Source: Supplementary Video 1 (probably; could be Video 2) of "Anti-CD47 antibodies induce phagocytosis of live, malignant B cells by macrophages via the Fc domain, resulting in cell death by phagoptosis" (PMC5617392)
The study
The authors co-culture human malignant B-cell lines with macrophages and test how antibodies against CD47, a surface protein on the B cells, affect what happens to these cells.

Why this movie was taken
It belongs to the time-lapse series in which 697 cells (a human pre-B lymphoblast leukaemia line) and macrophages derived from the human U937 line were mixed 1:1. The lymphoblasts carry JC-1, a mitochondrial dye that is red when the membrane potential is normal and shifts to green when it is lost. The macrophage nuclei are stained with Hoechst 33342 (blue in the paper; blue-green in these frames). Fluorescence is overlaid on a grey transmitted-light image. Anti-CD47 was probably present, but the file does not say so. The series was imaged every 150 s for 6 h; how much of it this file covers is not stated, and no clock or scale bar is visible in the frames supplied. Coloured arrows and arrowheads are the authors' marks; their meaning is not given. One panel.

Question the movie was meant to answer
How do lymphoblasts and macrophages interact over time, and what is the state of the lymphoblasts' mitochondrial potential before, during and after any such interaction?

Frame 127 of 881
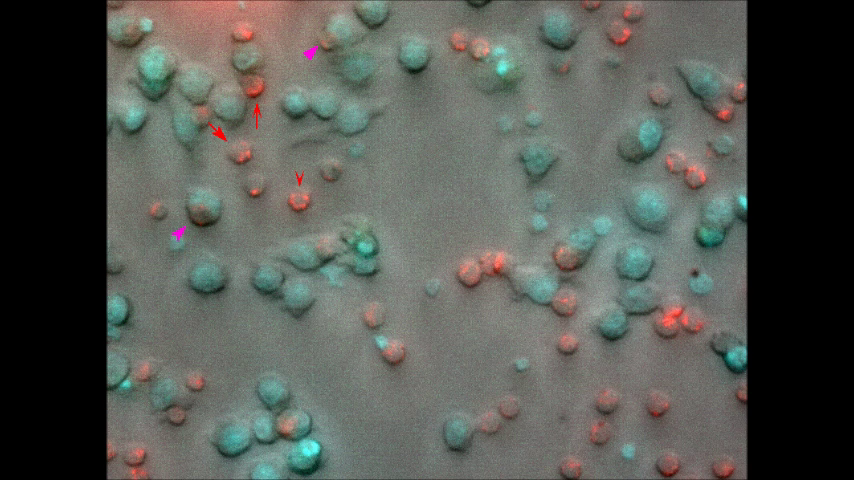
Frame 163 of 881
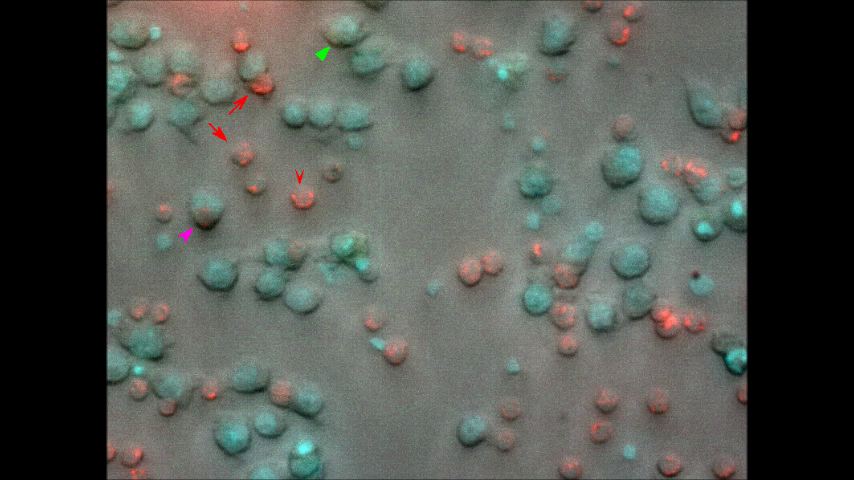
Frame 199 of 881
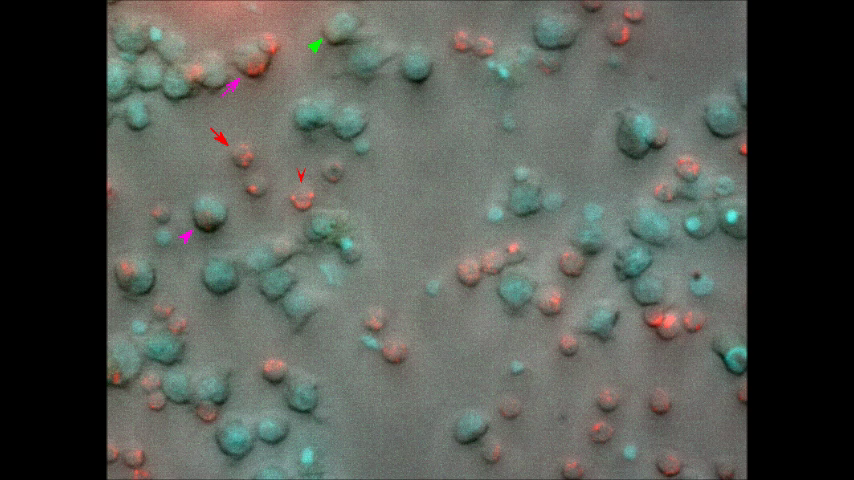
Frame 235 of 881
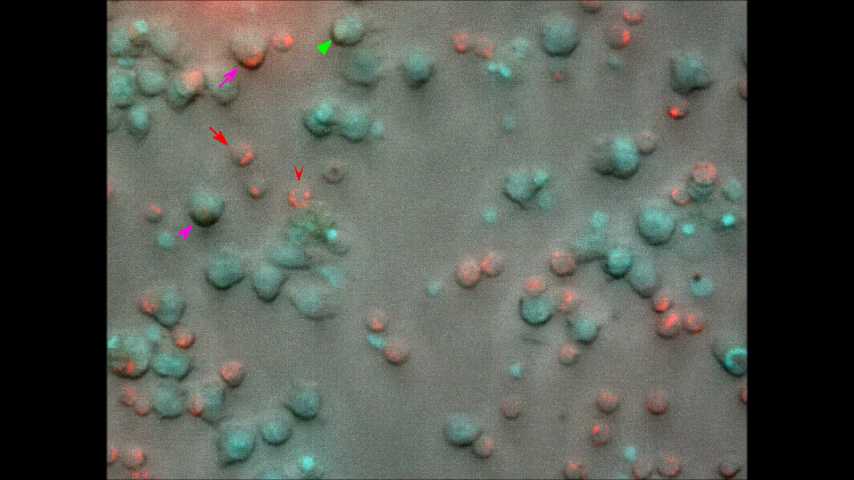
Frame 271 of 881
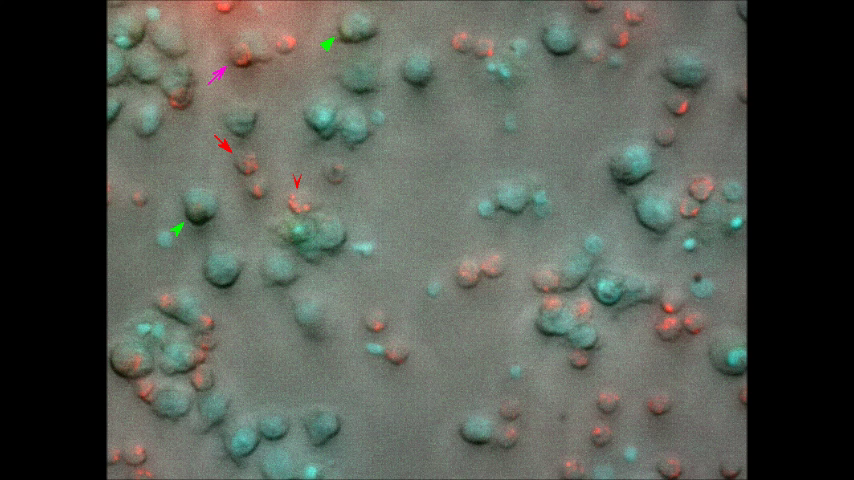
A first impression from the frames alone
Time to potential loss looks more uniform from first sustained macrophage contact than from apparent enclosure. Seen: from apparent capture to aggregate loss, the delay ranges from about 17 min (hauled lower-edge cell) to about 40 min. Counted from roughly when each cell first became engaged with a macrophage (about frames 127, 307, 271-307, 199 and 433), aggregates are gone at about frames 424, 646, 613, 487 and 829. At 18 frames per image and 150 s per image, that is roughly 40, 47, 43-48, 40 and 55 min. The cell that was hauled longest before enclosure lost potential fastest afterwards. Inference: part of the lethal process may begin at adhesion (antibody cross-linking, membrane nibbling, partial cup damage), with phagosome closure only finishing it. The sample is five cells, contact onsets are coarse, engagement sometimes switched macrophage, and one pair left view briefly.

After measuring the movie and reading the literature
Steady contact-to-death delay not borne out
A suggested steady 40–55 minute delay from first macrophage touch to mitochondrial failure in leukaemia cells does not survive re-measurement, because one of the five cells had been held by its macrophage for at least 70 minutes without failing and another could not be traced at all.

The first reader proposed that lymphoblasts lose mitochondrial potential a steady 40-55 min after first macrophage contact, and inferred that killing may begin at adhesion. What cannot be tested comes first: nothing here reports phagosome sealing, and no filmed cell had its uptake blocked, so cause is out of reach.

The time scale is sound. The movie holds 44 images, and its first marked cell is the one in Fig 3A, where three of four panels fit 150 s per image. The loss times of the three arrowed cells are also about right: their red aggregates collapse within a few images, while free cells fade slowly. For those three the contact delay really is the tighter one, about 45, 45 and 51 min against 32.5, 40 and 27.5 min from engulfment. One of the three touches a macrophage from the start, so its value is a minimum.

The claim fails on the other two. The left-edge captive cannot be traced to a first contact. The hauled lower-edge cell, said to be engaged from frame 433, lies beside its macrophage or is bridged to it in all 29 images from frame 91 to 595, and stays red for those 70 min. After the pair leaves view and returns, a cell that looks enclosed from about frame 685 loses its aggregates at about frame 757, not 829. Identity across that gap is uncertain; the earlier 70 min do not depend on it. A further cell was handled repeatedly by macrophages over 62 min and kept its aggregates, though contact was not continuous. In the second movie, contact-to-loss was about 20 and 55 min, and two cells were still marked polarised at about 45 min.

So 3 of 5 cells fit, 1 contradicts and 1 is untestable. This does not prove that enclosure is the better clock. Over six timed cells the relative spreads are alike (0.45 and 0.41); only the absolute spread is smaller from enclosure. One large left-edge macrophage also shows red aggregates inside its outline for 65 min, so enclosure is not always followed by prompt loss.

The paper gives about 30 min after engulfment and shows that antibody alone does not kill. With cytochalasin D about 90% of free cells stay viable, but attached cells are not scored. Contact nibbling of antibody-coated B cells is documented. Contact damage remains possible in principle; a uniform contact clock is not supported in these cells.

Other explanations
1) Damage starts at contact, closure finishes it (reader). For: tighter contact clock in 3 of 3 arrowed cells as a group; the longest-held cell was lost about 10 min after apparent enclosure. Against: >=70 min held without loss (1 cell), H, movie 2. Cytochalasin D (Fig 4) leaves about 90% of free cells viable, but scores only free cells and may also stop nibbling, so it does not exclude this. About 20%.
2) Bleaching sets the late loss times. For: field red falls. Against: free cells F1, F2 fade slowly while captives drop to about 0 in 1-3 images. About 5% as main cause.
3) Focus or covering hides aggregates. For: single widefield plane. Against: captives turn yellow-green; Fig 3A ratio 1.9>0.5. About 5%.
4) Either clock is just noise at n=6: cannot be excluded and is compatible with the explanation above.
5) Hauled-cell identity swap at img 29-30: about 25%; affects only the >=92.5 and 10 min values, not the >=70 min.

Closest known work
Nearest opened: PMC5617392 (source): same cells, same movie, delay from engulfment; differs in having no contact clock. PMC3022012 (passages opened): macrophages strip rituximab and membrane from B cells within minutes of contact; no potential or death timing in the passages read. PMC12716991 (passages opened): anti-CD47-opsonised cells nibbled or engulfed; no contact-to-death timing in the passages read; cites Velmurugan 2016 (PMC4975628) on trogocytosis causing death, not available here, known by title only. PMC4622648 and PMC5048169 (passages opened): time engulfment, not potential loss. Left as new: nothing established; only a per-cell contact/enclosure table on 6 cells.

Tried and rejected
Spliced or repeated images: none beyond held frames. Fixed whole-field red threshold: rejected, field fades. Automatic macrophage-edge distance: too coarse, as free cell F2 scored 8-23 px, so contact was judged by eye, not blind. Movie 2 colour traces: contaminated by arrows. Left-edge captive: unassignable. Claiming that enclosure is the tighter clock: dropped, not supported in relative spread. Treating H as continuously held: dropped.

